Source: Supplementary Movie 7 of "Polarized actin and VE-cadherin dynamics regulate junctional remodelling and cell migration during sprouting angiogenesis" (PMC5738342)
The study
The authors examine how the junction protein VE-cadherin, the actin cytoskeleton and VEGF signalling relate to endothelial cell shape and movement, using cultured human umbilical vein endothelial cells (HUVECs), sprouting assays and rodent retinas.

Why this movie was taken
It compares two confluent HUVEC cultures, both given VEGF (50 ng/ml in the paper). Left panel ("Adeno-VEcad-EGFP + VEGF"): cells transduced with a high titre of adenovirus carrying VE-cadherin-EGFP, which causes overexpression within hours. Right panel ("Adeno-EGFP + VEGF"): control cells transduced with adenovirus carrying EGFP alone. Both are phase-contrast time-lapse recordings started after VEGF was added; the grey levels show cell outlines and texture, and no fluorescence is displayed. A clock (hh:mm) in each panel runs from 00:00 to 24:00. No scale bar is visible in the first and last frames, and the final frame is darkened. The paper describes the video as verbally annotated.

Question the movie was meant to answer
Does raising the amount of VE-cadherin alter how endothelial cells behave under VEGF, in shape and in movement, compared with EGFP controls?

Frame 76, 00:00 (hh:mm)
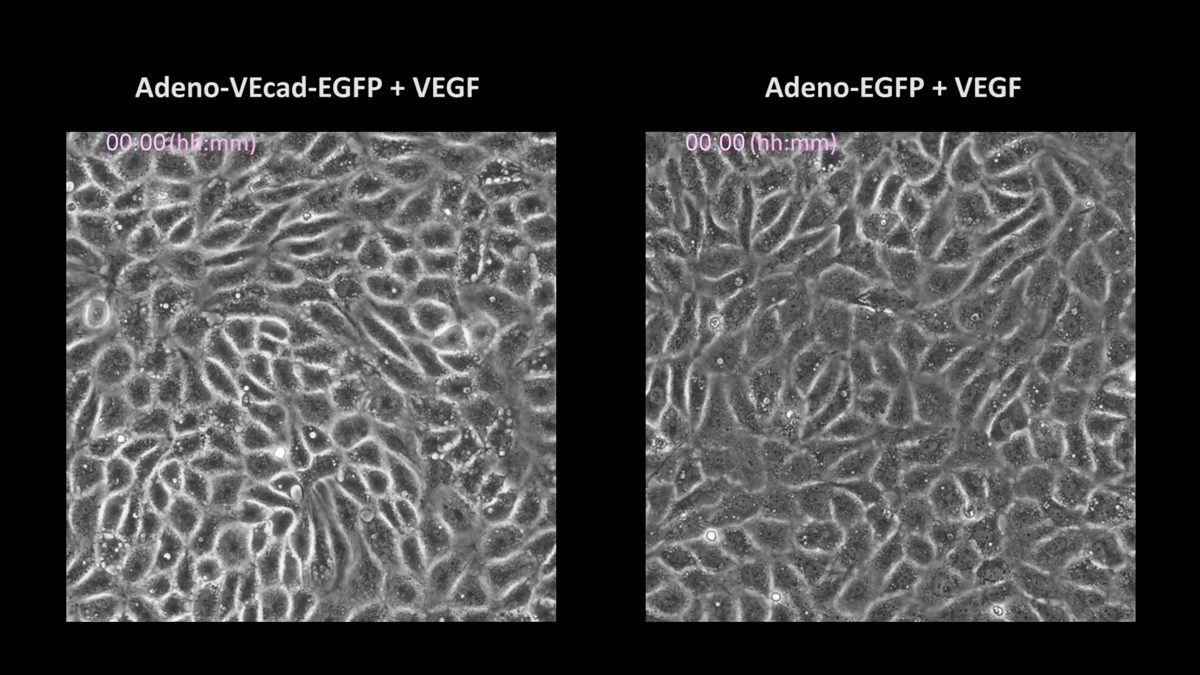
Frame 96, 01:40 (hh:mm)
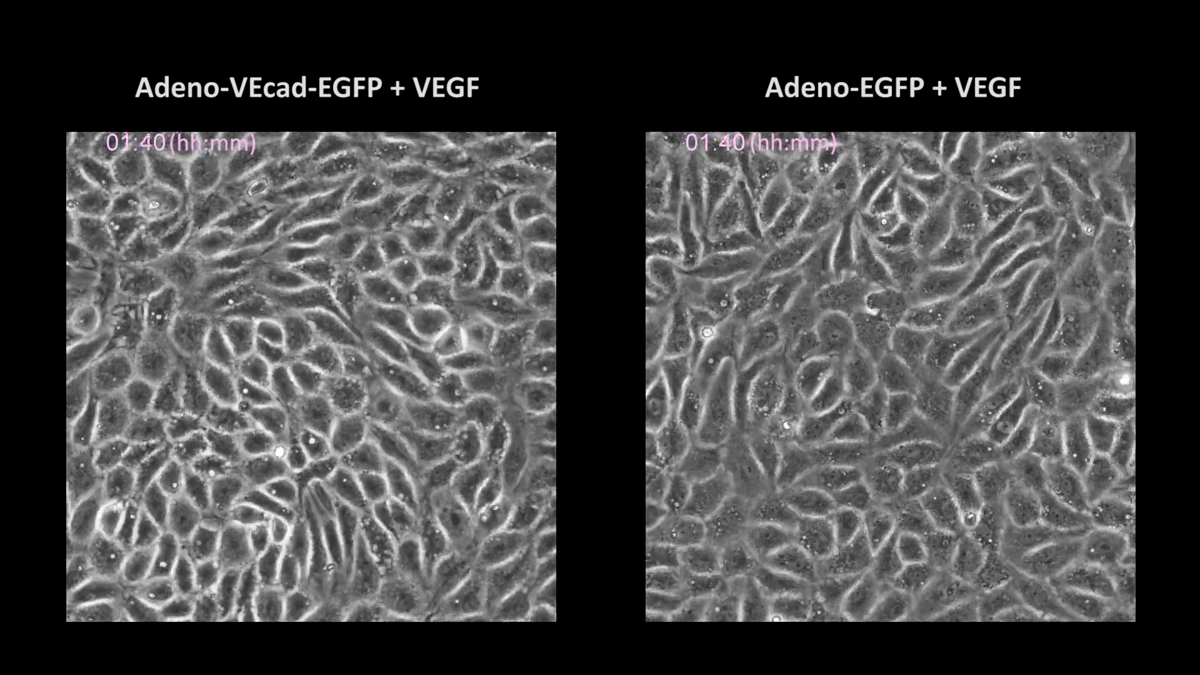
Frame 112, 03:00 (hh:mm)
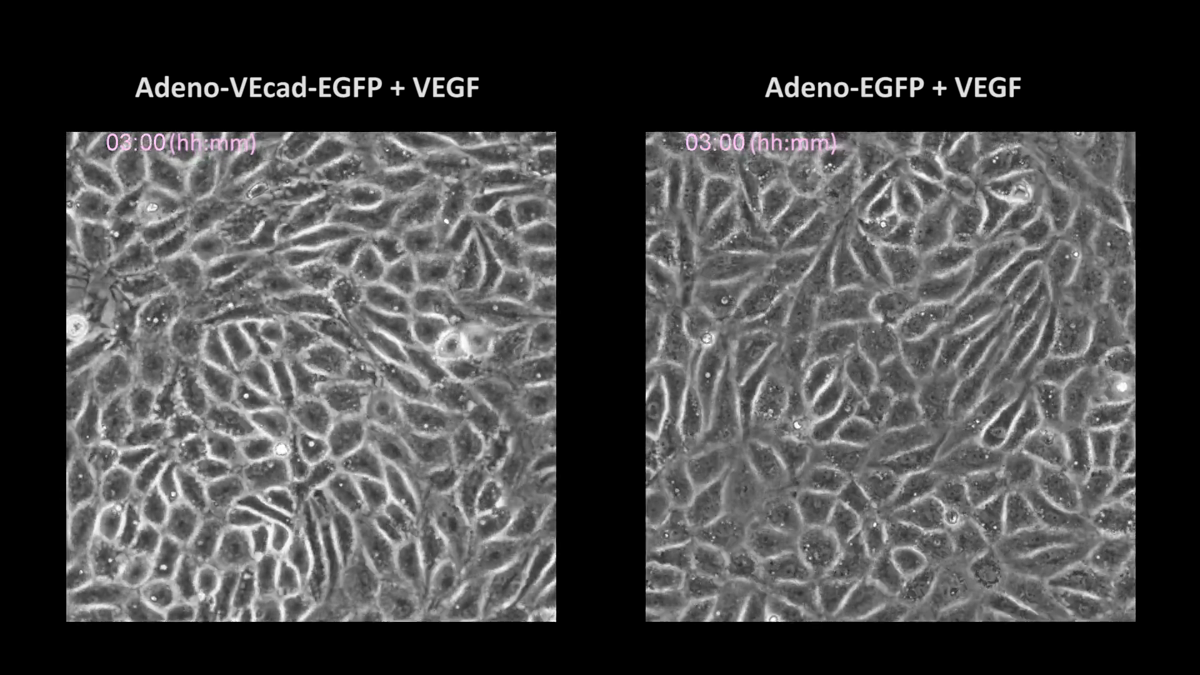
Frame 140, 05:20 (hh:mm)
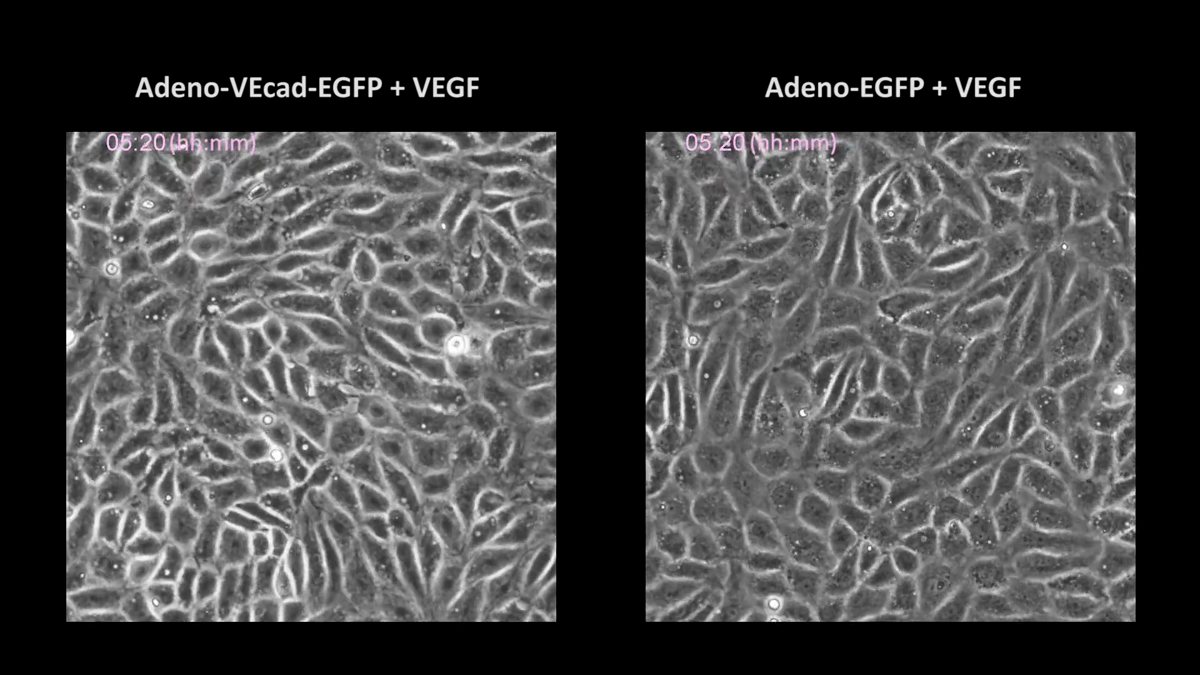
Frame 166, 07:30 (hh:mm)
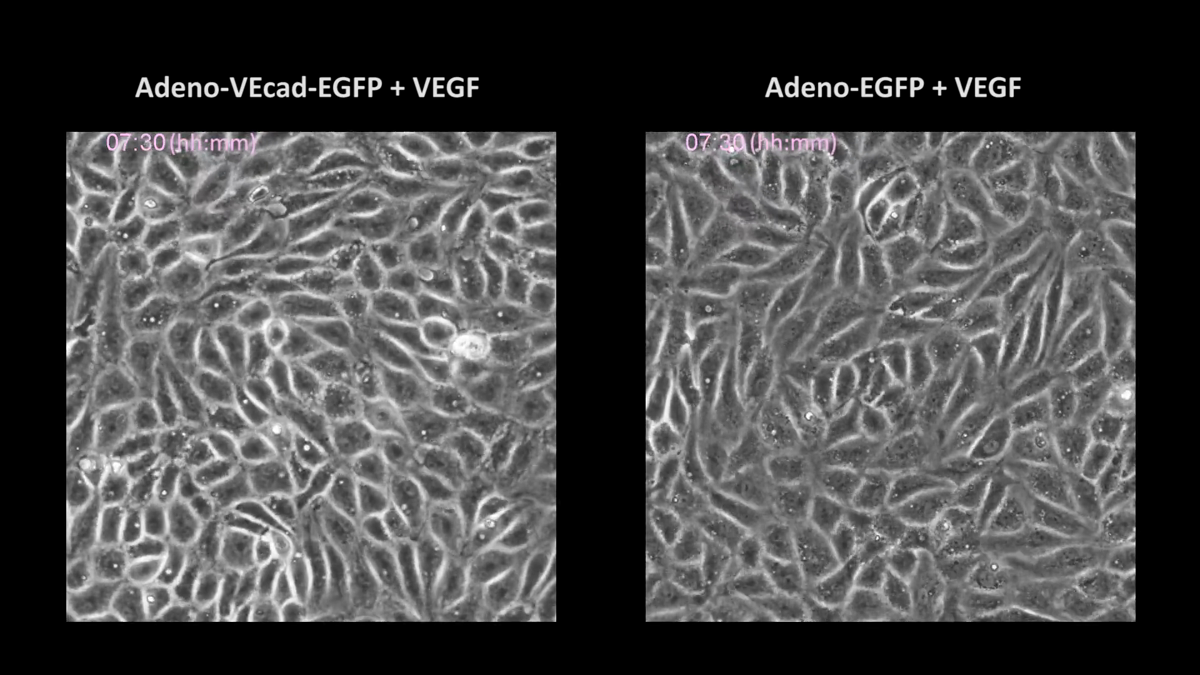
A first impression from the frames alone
The motility restraint precedes the shape difference and looks larger than the effect of omitting VEGF. By the measurements in the notes, control cells shift about twice as far as VE-cadherin cells within the first 01:40, while shapes diverge only from about 09:50. In the companion recording, PBS cells moved about four-fifths as fast as VEGF cells, whereas VE-cadherin cells here move about half as fast as controls or less. Inference: excess VE-cadherin may brake basal neighbour exchange and not only VEGF-stimulated motion, and elongation may follow from sustained sliding instead of being set independently. The comparison crosses movies and each condition has one field.

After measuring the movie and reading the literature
Extra VE-cadherin slows cells before shapes diverge
In one movie pair, blood-vessel cells given extra VE-cadherin, a cell-to-cell adhesion protein, already moved about 40% less than controls in the first ten minutes, hours before the two cultures differed measurably in shape.

The test that would settle the cause, VE-cadherin overexpression without VEGF recorded from before transduction, does not exist among these movies. What follows is one movie pair, one field per condition.

The order of events is seen. In the first ten-minute interval VE-cadherin cells move 0.54 px and EGFP controls 0.94 px. Over 100 minutes the ratio is 0.59, and 0 of 110 VE-cadherin windows exceed the control median in the first 5 h. The gap persists in 4 of 4 cell-size classes, though a denser VE-cadherin field is not excluded. My 24-hour ratio, 0.59-0.61, matches the paper's tracked cells. Aspect ratios cannot be told apart until about 8 h and part from 10 h; the paper's larger sample parts at about 6-7 h.

The best reading, inferred, is a slow state that preceded recording. Experiments began 24-72 h after transduction. A scratch assay with no stated VEGF addition shows a similar proportional slowing, about 0.63. The authors report that excess VE-cadherin blocks JAIL, and a later study finds that overexpression gives a mature monolayer phenotype. The medium contains supplements, so independence from VEGF is untested.

The claim that the brake exceeds the loss of VEGF is only partly borne out. In Movie 5, PBS/VEGF speed varies from 0.61 to 0.89, and by net displacement falls to 0.53 at 12-18 h, lower than Movie 7's 0.62. The brake is larger early, not late, and the experiments differ in absolute speed.

Elongation does not simply follow from sliding. Controls slow by 35-42% as they elongate. In Movie 6, siVEGFR2 cells move more than siNt but hardly gain alignment, with poor image matching as a caution. YAP/TAZ-depleted cells elongate while migrating poorly. Against this, early speed weakly predicts later alignment in the VE-cadherin panel (0.26), while EGFP (0.16) is not significant and Movie 5 VEGF is negative (-0.70). A contribution is not excluded.

What is new is modest. The paper reports the slowing, plots elongation over time, but shows velocity only as a 24-hour bar and writes that it fell 'consequently'. Here the slowing is present first. It also means that part of the early gap cannot come from failed elongation. A two-by-two design at matched density would test the rest.

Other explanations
1. Density or health difference between wells (about 20% as main cause). For: the VE-cadherin field looks more compact, may hold more cells, and has more bright rounded cells by 24 h. Against: gap persists at matched cell area; same ratio in the paper's tracked cells, stated representative of three experiments.

2. Extra VE-cadherin blunts a fast VEGF response within minutes (about 10%). For: VEGF is present from the start, no earlier frames; rescaled PBS/VEGF reaches 0.65 at 1.7-6 h. Against: gap complete in the first interval.

3. Measurement artefact (under 3%). Against: drift removed, duplicates skipped, shifts recovered, agreement with the paper's tracking.

4. Blocked elongation lowers velocity, the paper's wording (about 5% for the early gap). For: late in the EGFP panel, aligned regions move more (0.40), and the paper finds elongated cells travel further (Fig. 4d). Against: speeds differ while shapes overlap, here and in the first 6 h of Fig. 4n.

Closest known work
Nearest: PMC5738342 (source, opened): same perturbation, slower 24-h velocity with VEGF, slower scratch migration, elongation over time. Left as new: the speed time course and its order relative to shape, which runs against the word 'consequently'.

PMC13137838 (2026, opened): VE-cadherin overexpression gives subconfluent HUVEC a mature, quiescent-type phenotype (linear junctional actin, no stress fibres, sharper borders); VEGF is not mentioned in that section. Supports a standing state. Differs: no velocity of overexpressing cells in the passages read.

PMC7815704 (2021 review, opened): high local VE-cadherin blocks JAIL; JAIL serve randomized and polarized migration. Differs: no timing.

PMC5814147 (2018, opened): YAP/TAZ knockdown removes JAIL and slows migration, yet cells elongate and align. Differs: another perturbation.

PMC6119192 (found, not opened): junction-based lamellipodia in vivo.

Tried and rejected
Frame duplication, drift and matching error do not explain the gap. Automated density was threshold-dependent; area-matched speeds used instead. The 30-min lag in full-scale Movie 5 saturated the search range and was discarded; the movie was rescaled. Absolute comparison of Movies 5, 6 and 7 was rejected: Movie 7 shows no scale bar and control speeds differ several-fold. Regional prediction of alignment from speed gave opposing signs: VE-cadherin 0.26, EGFP 0.16, Movie 5 VEGF -0.70, PBS 0.03. The paper's Fig. 4c reports VEGF cells speeding up from 0-6 h to 24-30 h; my field averages fall in Movie 5 VEGF and in EGFP controls, so field averages do not reproduce that plot. Literature searches gave nothing closer.

